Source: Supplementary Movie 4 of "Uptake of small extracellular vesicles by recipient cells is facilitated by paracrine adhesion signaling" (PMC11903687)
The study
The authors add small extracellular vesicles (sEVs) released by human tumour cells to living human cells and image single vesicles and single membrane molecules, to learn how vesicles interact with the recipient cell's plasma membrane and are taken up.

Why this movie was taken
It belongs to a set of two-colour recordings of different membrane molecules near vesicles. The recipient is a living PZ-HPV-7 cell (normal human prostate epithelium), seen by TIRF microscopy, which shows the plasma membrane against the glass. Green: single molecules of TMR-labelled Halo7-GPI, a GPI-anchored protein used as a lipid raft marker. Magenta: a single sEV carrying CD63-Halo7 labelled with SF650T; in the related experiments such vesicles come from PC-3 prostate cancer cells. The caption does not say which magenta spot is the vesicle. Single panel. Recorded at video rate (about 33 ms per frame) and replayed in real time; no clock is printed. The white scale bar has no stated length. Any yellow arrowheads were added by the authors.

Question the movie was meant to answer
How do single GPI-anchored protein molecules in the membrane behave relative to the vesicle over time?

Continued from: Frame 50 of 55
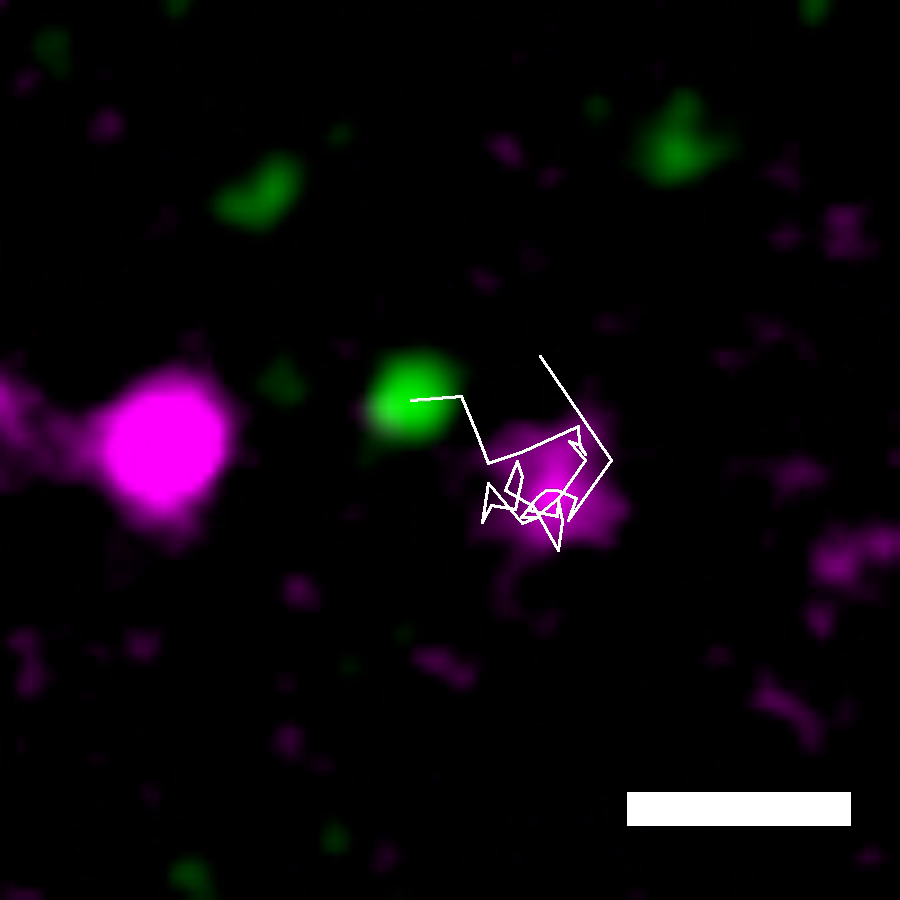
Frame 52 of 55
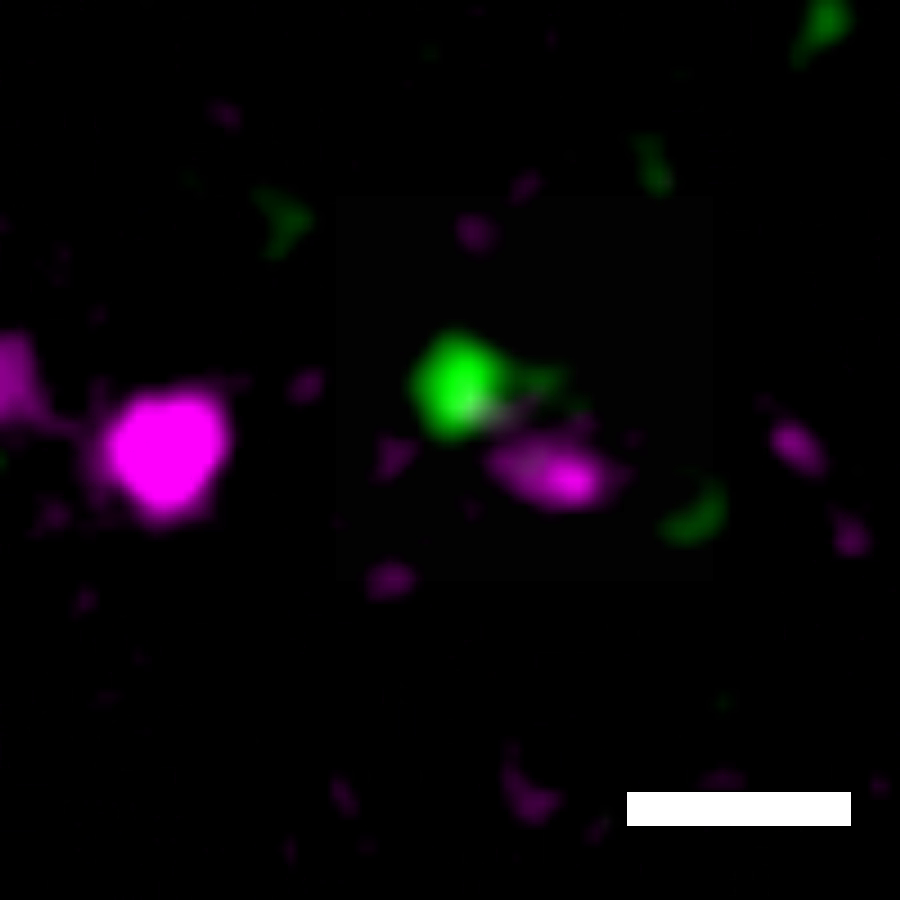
The Halo7-GPI molecule stops moving away from the dim CD63 patch and turns back toward it, so my note that it had come free may have been premature. After two outward steps of about 90 and 110 nm, it makes two of about 65 to 80 nm, ending with its edge almost touching CD63. This could be a lipid anchor drawn back to a weak, perhaps raft-like, zone around the vesicle. But a slow random walk would do the same, and steps this short about 250 to 300 nm from the patch's centre suggest that this molecule's slow motion is not due to the vesicle alone.

The GPI signal first dims and gains a side lobe toward the patch, then becomes bright and mostly compact again. A second GPI molecule may have passed or briefly met it. The authors' track then vanishes, probably because it ends here, so identity in the last frame is less certain. The bright CD63 source still has no GPI partner.

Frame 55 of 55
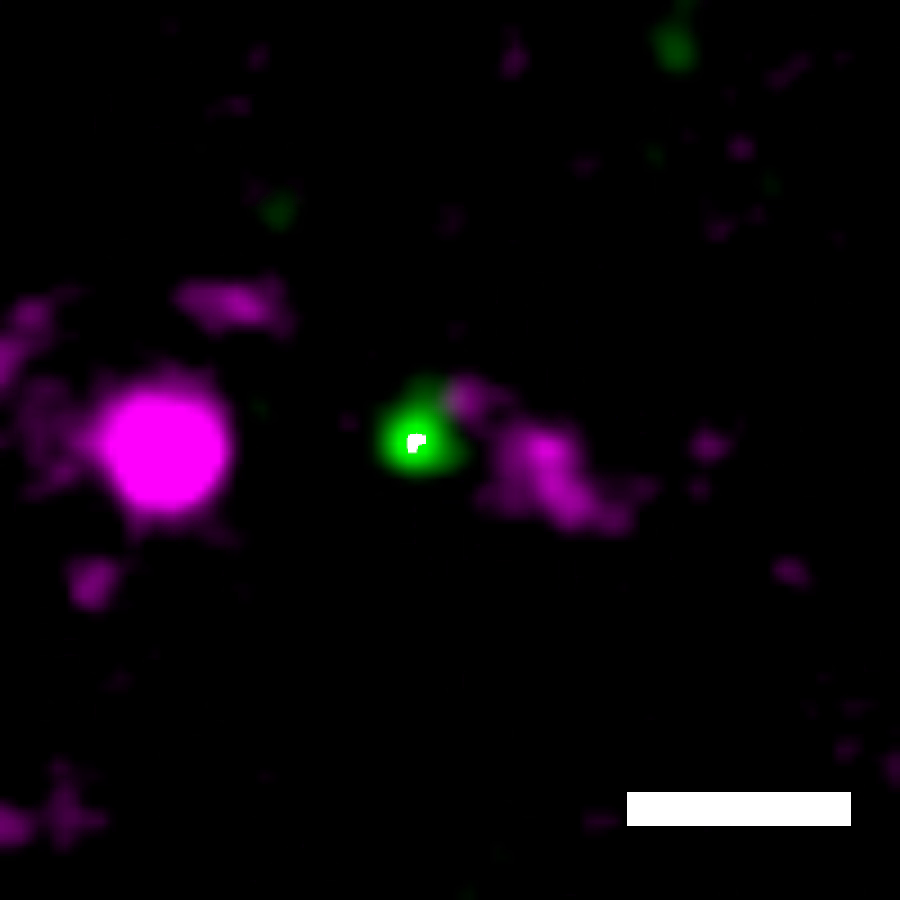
The Halo7-GPI molecule does not return to the dim CD63 patch: it hovers near the edge, then moves off again. Two steps of about 40 to 50 nm leave it almost in place. The narrow overlap that reappears comes partly from the weak CD63 outline spreading toward it, so this is no clear recapture. One step of about 130 nm then opens a gap from the main patch, leaving contact with only a faint CD63 speck, probably background. The turn back I noted was therefore a brief pause, if this untracked spot is the same molecule.

The recording favours weak, reversible retention near the vesicle candidate for about a second. A raft-like zone could explain that, but steps as short as those over the patch also occur here, off it. A faint GPI signal away from both sources likewise moves only about 55 to 80 nm per step before it is lost, and the bright CD63 source ends without a partner. Many tracks and a non-raft control would be needed to show vesicle-specific trapping.

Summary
Halo7-GPI sits in the outer leaflet of the prostate cell's plasma membrane by a lipid anchor alone, so a bound vesicle can slow it only through membrane lipids or outer-surface contacts. The recording proper is frames 15–55, about 1.3 s at 30 Hz (times below run from frame 15); the scale bar is 500 nm. One GPI molecule reaches the dim CD63 patch, which the authors' arrowheads identify as their vesicle, with steps of about 280 and 170 nm. From about 0.1 s it slows to a mean of about 50 nm per frame, still mobile, since an immobile GPI spot in the same field moves under 15 nm per frame. It stays within about 150 nm of the patch's average position for about a second, apart from one brief excursion, passing near its centre several times. Its signal almost vanishes at about 0.6 s, and it moves to another side of the patch at about 0.8 s. It leaves from about 1.0–1.15 s, with steps of about 70–135 nm. The CD63 patch stays in place to within about 40 nm. Weak, reversible retention, perhaps in a raft-like zone, would explain this, but a slow molecule near a vesicle by chance remains possible.

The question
The movie answers partly. One tracked GPI molecule arrives (15–17), slows (18–20), repeatedly gains and loses overlap with the vesicle (21–46), and leaves while CD63 remains (47–55). The authors mark three colocalisation events with arrowheads: 18–19, 26–30 and 37–44, lasting about 70, 170 and 270 ms. GPI therefore visits the vesicle transiently and repeatedly rather than binding stably, although overlap is also close in some unmarked frames (20, 36, 45). Three things limit this. The near-disappearance in frame 34 leaves the molecule's continuity uncertain. Other GPI molecules pause away from any vesicle, and the GPI protein Thy1 in other cells stalls for up to a few seconds without one (PMC5691105). The companion recording of integrin β1, a transmembrane protein, near a CD81 vesicle also carries colocalisation arrowheads, so overlap alone is not raft-specific. One track cannot show that the vesicle causes retention, or that rafts are involved.

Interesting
First, leaving the patch only partly restores mobility. Mean steps are about 50 nm over the patch (18–45) and about 80 nm after it (50–55), against about 230 nm for the two arrival steps. The vesicle may slow GPI further, or this molecule may be slow everywhere, perhaps in a cluster. Confidence is moderate for the step sizes, low for the cause. Compare diffusion against distance from vesicles over many tracks, with a non-raft lipid-anchored control and cholesterol depletion.

Second, GPI brightness jumps repeatedly (18, 29, 32, 41, 43, 49), for only one to three frames at a time, and follows step length only weakly. The white cores are display saturation at peak GPI brightness and also appear away from the vesicle. Short-lived GPI homodimers, about 0.2 s in other cells (PMC5691105), could contribute, but blinking is a strong rival. Confidence is low. Label GPI with two dyes and test for co-movement, using monomer brightness as calibration.

Third, the bright CD63 source loses its early GPI neighbours and has none from frame 31 onward. Those early contacts were mostly blurred rims, with the centres 175–270 nm apart and within 150 nm in only one frame (28), unlike the long close stay at the dim patch. Vesicles may differ in membrane engagement, or this source may be an aggregate, internalised, or stuck to glass. The lack of contact is fairly certain, the reason is not. Compare GPI residence across many vesicles, with surface-accessibility quenching and cell-free glass controls.

